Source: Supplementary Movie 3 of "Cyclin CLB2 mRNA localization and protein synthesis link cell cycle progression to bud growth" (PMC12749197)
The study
The authors follow CLB2 mRNA and Clb2 protein, a B-type cyclin needed for mitosis, in single Saccharomyces cerevisiae cells through the cell cycle, in wild type and in mutants affecting the mRNA, and compare protein levels, bud size and division timing.

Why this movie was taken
It is the wild-type reference for live imaging of the protein; matching movies show mutant strains. Unsynchronised cells grow at 30 °C on an agarose pad of synthetic complete medium with 2% glucose. Clb2 is tagged at its own gene with yeGFP (green). Cdc10-mCherry (magenta) labels the bud neck and is used to time budding and division and to link mother and daughter. Both are overlaid on brightfield (grey). Widefield microscope, 100x objective, fluorescence binned 4 × 4, so it looks coarser than the brightfield. Single panel, one image every 5 min; the printed clock (hours:minutes) runs from 00:00 to 05:35. Scale bar 5 µm.

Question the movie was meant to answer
Where in the cell is Clb2 protein found, and how do its level and location change as wild-type cells bud and divide?

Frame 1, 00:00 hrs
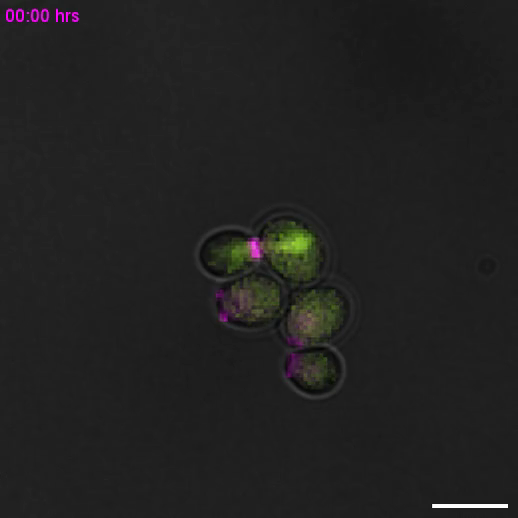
This small microcolony of budding yeast shows two ends of the Clb2 cycle side by side. From other work, Clb2 is made from G2 into mitosis, binds the kinase Cdk1, and drives spindle maturation and the switch of bud growth from the tip to the whole bud surface. It is mostly nuclear, with smaller pools in the cytoplasm, on the spindle and spindle poles, and at the bud neck. APC/C, with Cdc20 and then Cdh1, marks it for destruction so that cells can exit mitosis. Cdc10 is a septin that forms the neck collar, which splits at cytokinesis. The movie asks when and where Clb2-yeGFP rises and falls against that clock.

Now the large-budded cell is in mitosis: Cdc10 is concentrated at its neck, and Clb2 is brightest in a mother-cell patch, most likely the nucleus, that stretches toward the neck. Weaker Clb2 lies in the bud just across the neck, so the nucleus is probably entering the bud, though without a DNA marker this could be cytoplasmic protein. The three unbudded cells show only a faint, diffuse signal, perhaps partly autofluorescence, and weaker cortical Cdc10. In the lower two these patches lie near their contact, suggesting a recently separated pair in G1. The third cell's paired spots could be an old ring or a new bud site.

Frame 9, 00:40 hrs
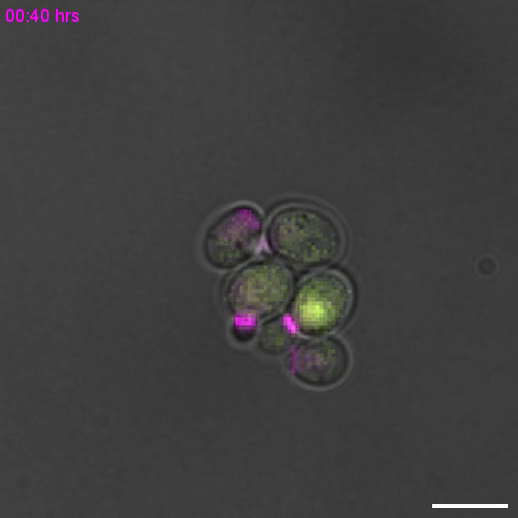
The large-budded cell left mitosis while two neighbours began new cycles. Its Clb2 was confined to a compact mother-cell patch plus weak bud signal at 00:05 and was near background by 00:15. Loss this fast implies destruction, probably by APC/C, rather than dilution. The nucleus was therefore probably already dividing at 00:00, not just entering the bud. Cdc10 at that neck then weakened and broadened, and by 00:40 the daughter had pivoted away, so Clb2 disappeared well before visible separation.

The mother of the lower pair put out a bud by about 00:15–00:25, with a sharp Cdc10 collar. Clb2 rose clearly by 00:35 into a round, probably nuclear mass near the neck, while the bud stayed faint. New synthesis and nuclear import probably drive this rise. The third cell has only a tiny bud and no Clb2 focus, so budding precedes accumulation. The smaller lower cell remains unbudded, consistent with the longer G1 known for daughters.

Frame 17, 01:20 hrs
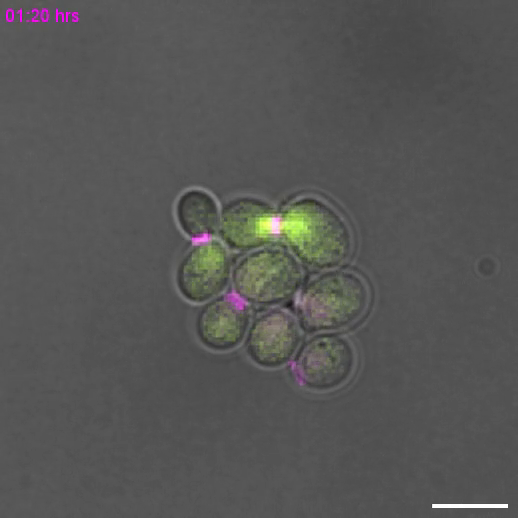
Two cells passed from high Clb2 through mitotic exit, one after the other. In the right-hand mother, Clb2 split by 00:55 into a patch on the side away from the neck and another in the bud, as expected if anaphase had separated the nuclei. The mother's patch largely disappeared by 01:00 and the bud's faded by 01:05. In the middle cell, Clb2 peaked in the mother at 01:05. By 01:10 the mother had dimmed and a bright patch had appeared in the bud, which faded by 01:20. Anaphase with earlier destruction in the mother would explain this, but so could passage of the nucleus into the bud or a change of focus. Cdc10 collars again weakened after Clb2 fell, and the right-hand pair has now split.

The first division's mother rebudded, and its Clb2 rose from about 00:55, moved against the neck and now spans it, probably as the nucleus stretches into the bud. Its daughter, budded by 00:55, shows only a modest Clb2 rise, so it lags its mother. The lowest cell remains unbudded with little Clb2.

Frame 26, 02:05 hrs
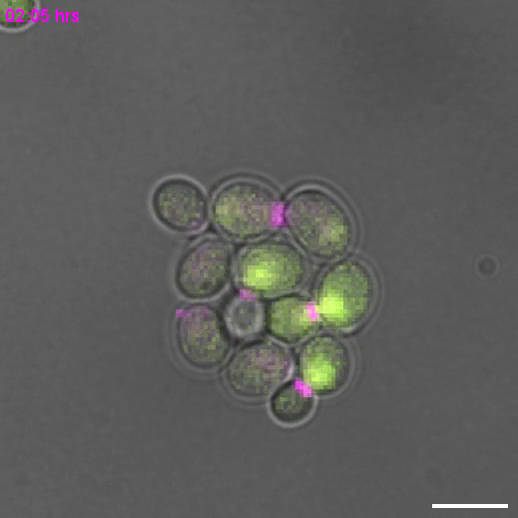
Two mitoses finished in reverse order. The first division's daughter, which seemed to lag, overtook its mother: its Clb2 reached the neck by 01:30, formed separate patches in mother and bud by 01:40 and was gone by 01:50. In its mother, bright Clb2 straddled the neck until at least 01:50. By 02:00 it lay in patches far from the neck on both sides, and by 02:05 it was nearly gone. The 01:20 picture was therefore more likely a nucleus held at the neck before anaphase than one already dividing. A delayed Cdc20 activation, perhaps through a checkpoint, could explain the wait. Separation followed by loss again suggests APC/C-driven destruction.

Three other cells entered new cycles. The right-hand and middle mothers rebudded, and the long-unbudded lowest cell budded by 01:50. Clb2 rose in all three, becoming concentrated in probable nuclei, with the middle mother last. Both these mothers' newest daughters remain unbudded and low in Clb2, fitting a longer daughter G1.

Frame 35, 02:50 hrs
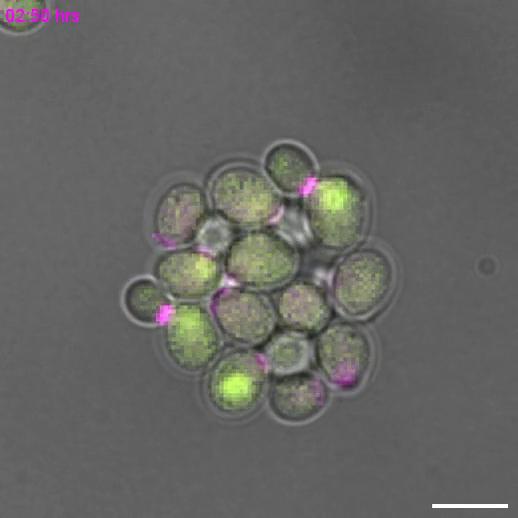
Three cells finished mitosis almost together, although the middle mother had begun accumulating Clb2 last. At 02:10 their Clb2 was still high; by 02:20 the lowest cell had compact patches in mother and bud, as expected of separated nuclei, while the right-hand and middle pairs were already dimmer, and by 02:30 all were near background. This again points to APC/C-driven destruction in both halves, although the right-hand mother's patch faded before its bud's. The Cdc10 collars weakened later, and the pairs have since come apart.

Elsewhere, new cycles are building Clb2. The lower-left cell budded by 02:30 and became clearly enriched by 02:50. The bottom cell's Clb2 rose from 02:30 into a bright, probably nuclear mass; a refractile object beside its Cdc10 may be an out-of-focus bud. These are probably the two previously lagging daughters, now past G1. At the top, one member of the newly separated pair budded by 02:40, and its Clb2 rose within 10 minutes; its partner stays unbudded and faint.

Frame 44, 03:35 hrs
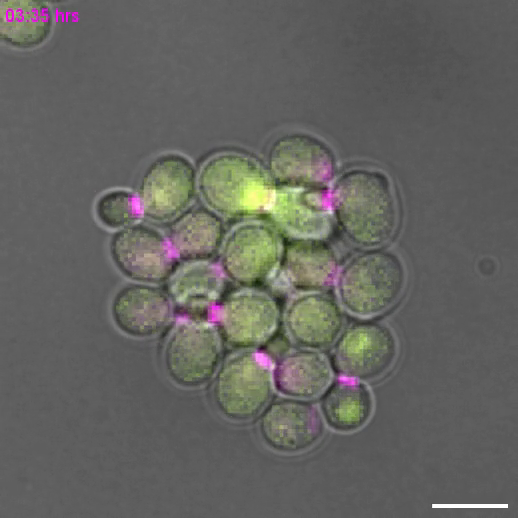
Six cells ended their Clb2 cycle in this interval, each on its own schedule. The bottom cell went from bright to near background by 03:00, and the refractile object beside it later came into view as a cell, so it probably was the bud. The top-right mother followed by 03:10. The lower-left cell's Clb2 spanned the neck at 03:05, split into mother and bud patches by 03:10 and was gone by 03:20. The right-hand mother lost hers by 03:20, slightly before its bud, and the left-hand pair faded by 03:30–03:35. In the central cell, a bright, probably nuclear mass collapsed between 03:30 and 03:35, again implying switch-like proteolysis.

The top-middle cell has kept Clb2 against its neck since 03:00, with signal now appearing in its out-of-focus bud; its nucleus is probably still waiting there or only now dividing. The lower-right cell budded by 03:00, accumulated Clb2 by 03:20 and now has separate mother and bud patches, as in anaphase. The upper-left cell, budded by 03:20, is only beginning its rise.

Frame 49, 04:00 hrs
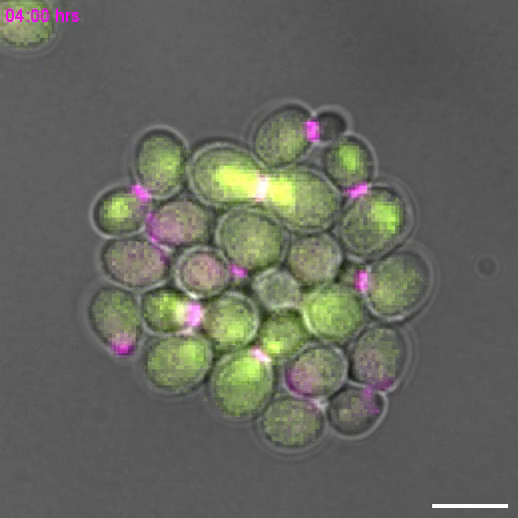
Several cells passed through anaphase while one stayed in a prolonged high-Clb2 state. In the top-middle cell, Clb2 showed strongly in the bud at 03:45, but the bud came into focus in that same interval, so the apparent entry may not be real. By 03:55 Clb2 lay mainly on the mother side, and now it spans the neck. Such shifts fit an undivided nucleus held at the neck and pulled by dynein, as reported in pre-anaphase cells delayed by DNA damage (PMC4572706), so APC/C-Cdc20 is probably still restrained. Its present elongation could be anaphase beginning.

The upper-left and upper-right cells were faster: Clb2 rose from about 03:35–03:45 and now forms separate mother and bud patches, the upper-left mother already dimming. The centre-left cell looks similar, while the lower cell's Clb2 is newly concentrated in its bud near the neck. The lower-right pair lost its separated patches by 03:45, before its Cdc10 collar broadened and split.

The top cell's Cdc10 sharpened before a small, Clb2-poor bud emerged. The far-left cell's new cortical Cdc10 patch probably marks its next bud site.

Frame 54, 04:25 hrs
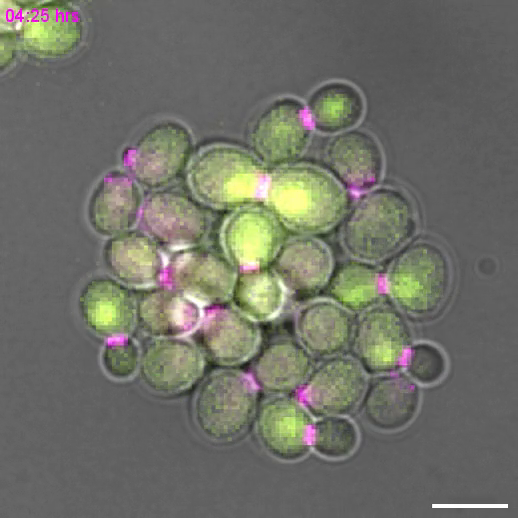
The top-middle cell still resists mitotic exit while its neighbours complete it. Its Clb2 stays high, switching between separate patches and a mass spanning the neck, and now lies mostly in the bud. The elongation at 04:00 was therefore probably not the start of a completed anaphase; prolonged restraint of APC/C-Cdc20 fits better.

The upper-left and upper-right pairs lost Clb2 in both halves by 04:10, as expected after anaphase, and their Cdc10 collars broadened later. In the lower pair, the mother's Clb2 faded before the bud's, which was gone by about 04:20.

The far-left cell's Cdc10 patch did become a bud neck by 04:05. Its Clb2 rose over the next 10–20 minutes into a probable nucleus, a sequence repeated in the lower-right and bottom cells. The central cell rebuilt Clb2 from about 04:15. In the top cell, the Clb2 focus appeared in the bud between 04:20 and 04:25 as the mother dimmed, so its nucleus may have moved through the neck, although anaphase with earlier loss in the mother is possible.

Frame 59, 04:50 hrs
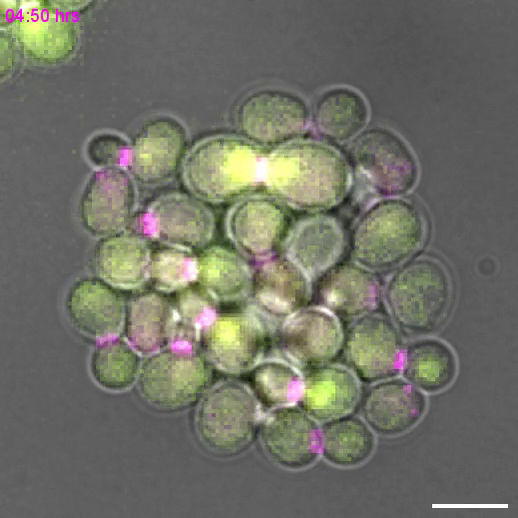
One cell remains locked in a high-Clb2 state while five neighbours leave mitosis, so exit is decided cell by cell. The top-middle cell's Clb2 lay mainly in its bud until 04:30, then straddled the neck from 04:35 and is now brightest on the mother side. Nearly two hours without loss fits an undivided nucleus and restrained APC/C-Cdc20, probably through a checkpoint.

The far-left and bottom cells show the normal pace: Clb2 appeared across the neck by 04:35, was in both mother and bud at 04:40, and is now low. The central pair was bright in both halves at 04:30 and dimmed in both together by 04:40. In the right-hand pair, the bud's patch had dispersed by 04:30 while the mother's stayed compact, fading by 04:40, so loss does not always begin in the mother. In both pairs Cdc10 broadened only afterwards. The top bud lost its focus by 04:35, so the 04:25 picture was probably late anaphase with earlier loss in the mother. The lower-right cell's Clb2 has just appeared in its bud as the mother dims.

New accumulation begins in several inner cells from about 04:40, while the upper-left cell budded by 04:35, before its modest Clb2 rise.

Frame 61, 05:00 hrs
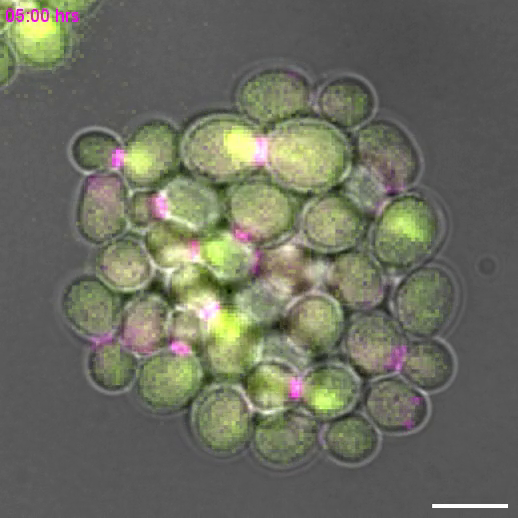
The colony is again at every stage of the Clb2 cycle, and the top-middle cell has still not exited mitosis. Its Clb2 straddled the neck until 04:55, then withdrew to a bright mass on the mother side, leaving only diffuse signal in the bud. Another shift of an undivided nucleus fits best, with APC/C-Cdc20 probably still restrained, although earlier loss from a separated bud nucleus is not excluded.

The lower-right pair exits normally: its bud's Clb2 focus was gone within five minutes, by 04:55, while Cdc10 weakened and broadened. In the central pair, which lost Clb2 earlier, the collar has resolved into separate Cdc10 patches, one on each cell, as expected when a split septin ring is shared between mother and daughter.

Clb2 is building in the upper-left mother, concentrating near the neck while its bud stays faint, and in the right-hand cell. Among the inner cells, one focus brightens and another moves toward its neck, probably as nuclei prepare for division.

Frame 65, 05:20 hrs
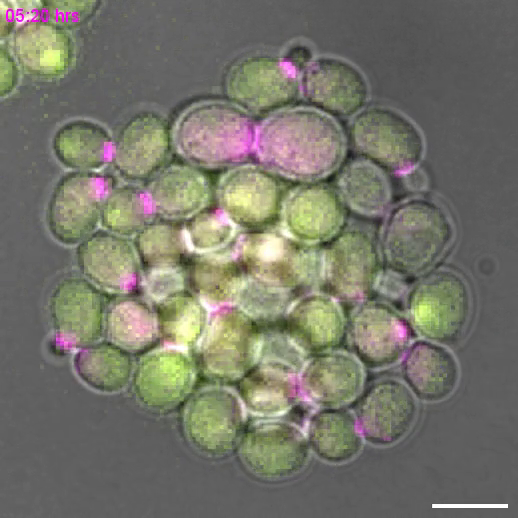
The top-middle cell has finally left mitosis, so its two hours of high Clb2 was a delay and not a permanent arrest. Between 05:00 and 05:05 its Clb2 went from one mass at the neck to two patches at opposite ends of mother and bud, the bud's weaker, and both were nearly gone by 05:10. This supports an undivided nucleus until then. Probably a checkpoint released APC/C-Cdc20, and anaphase and Clb2 destruction then ran at normal speed. Its Cdc10 collar broadened and began to split only afterwards. With Clb2 gone, both halves show a diffuse mCherry-channel signal several times stronger than in most outer neighbours, perhaps unassembled Cdc10 or autofluorescence of a stressed cell.

The upper-left pair shows the same sequence without the wait: Clb2 spanned the neck at 05:10, formed separate patches at 05:15 and was low by 05:20. The right-hand cell, the bottom pair and several inner cells also lost theirs.

New cycles overlap these exits. Cdc10 sharpened in the top and lower-left cells at about 05:10, before small Clb2-poor buds emerged. Clb2 rises in the far-right cell, and another lower-left mother now has Clb2 in its bud.

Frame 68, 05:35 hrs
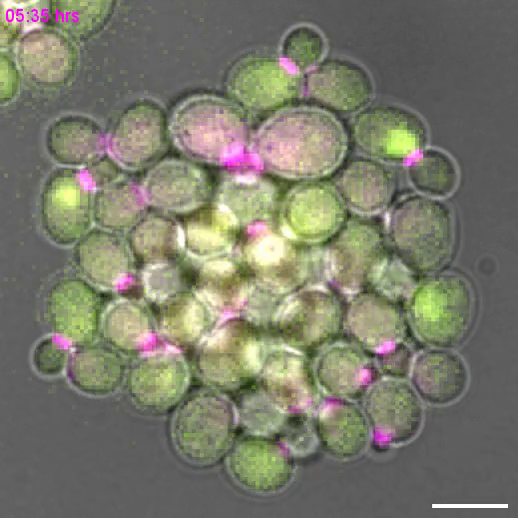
The top-middle pair, freed from its long delay, is probably already preparing to bud again: its Clb2 stays low while Cdc10, first split at the old neck, gathers from 05:25 into strong patches beside the former division site. This fits new septin assembly in G1, next to the old site as in axial budding. The daughter grew large during the delay, so its G1 may be short. The diffuse mCherry-channel signal in both halves rises further, so the bright patches could also partly reflect an unusually large Cdc10 pool.

Elsewhere the cycle runs at normal speed. In the upper-right cell, Clb2 went from little at 05:20 to a bright, probably nuclear mass against the neck by 05:35, while its bud grew and stayed Clb2-poor. The left-hand and top mothers also accumulated Clb2 after budding. In the lower-left pair, the mother dimmed by 05:25 and the bud by 05:35. In the bottom pair, Cdc10 divided between the cells, and one sharpened a new patch with Clb2 still low.

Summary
Budding yeast cells make a pulse of Clb2 in each cycle: they bud first, accumulate it through mitotic entry, then remove it to exit mitosis. From other work, Clb2-Cdk1 drives mitosis, and APC/C with Cdc20 and then Cdh1 targets Clb2 for destruction. One large-budded cell lost its signal by 00:15, before its Cdc10 collar weakened and its daughter pivoted away. Later cells repeated this order: a Cdc10 collar and Clb2-poor bud, a Clb2 rise often 10–20 minutes later, a mass near the neck, patches in mother and bud, then loss within about 5–15 minutes. Mothers often rebudded before their newest daughters, so cycles drifted apart and, by 04:00, the colony held most stages at once. The top-middle cell kept high Clb2 from about 03:00 until 05:05, then lost it by 05:10. Its Cdc10 split afterwards and gathered into new patches by 05:35, with Clb2 still low and unusually strong diffuse mCherry-channel signal in both halves.

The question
The movie answers clearly for timing and partly for location. Clb2 is low in unbudded and newly budded cells, rises after budding, and falls before Cdc10 splits (00:00–00:15, 05:10–05:20). It concentrates in a compact, probably nuclear mass, with weaker diffuse, probably cytoplasmic signal (02:05). The mass moves to the neck, and separate patches appear in mother and bud before loss (01:40, 02:20, 05:05, 05:15). Without DNA or spindle markers, nuclear position is inferred, and spindle pools are unresolved. Bright Clb2 overlapping Cdc10 at 04:00 and 04:50 could be a neck pool or a nucleus passing through. Levels are relative; autofluorescence and crowding blur low values.

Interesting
1. The top-middle cell held Clb2 for two hours while it shifted across the neck and the bud grew nearly as large as its mother. The cell was itself the bud of a slow division, in which Clb2 stayed high from about 01:05 to 02:00, so an inherited problem is possible. A spindle-assembly or DNA-damage checkpoint could explain this; damaged pre-anaphase cells can hold a nucleus across the neck through dynein (PMC4572706). The spindle-position checkpoint, which responds to a misaligned anaphase spindle (PMC3343086), fits less well. The delay is certain; its cause is not. Imaging tubulin, a nuclear marker and Pds1, with *mad2Δ*, *rad9Δ* or *bub2Δ* strains, would separate these.

2. Clb2 often disappeared from the mother before the bud (01:00–01:05, 01:10–01:20, 04:45–04:50, 05:25–05:35), which could mean unequal destruction after nuclear separation. The order is not fixed: the bud's patch went first in the left-hand pair at 03:25 and the right-hand pair at 04:30, and the central pair dimmed together by 04:40. Focus and passage of the nucleus into the bud could contribute. Z-stacks with a nuclear marker, quantified in many cells and in *cdh1Δ*, would test it.

3. Within 30 minutes of losing Clb2, the delayed pair gathered strong Cdc10 patches beside the old division site. The large daughter may have a shortened G1, but the patches are hard to assign, no clear new bud had appeared, and the diffuse mCherry-channel signal suggests either excess unassembled Cdc10 or stress autofluorescence. Following Whi5 nuclear exit and budding against daughter size, with an untagged control for autofluorescence, would test this.

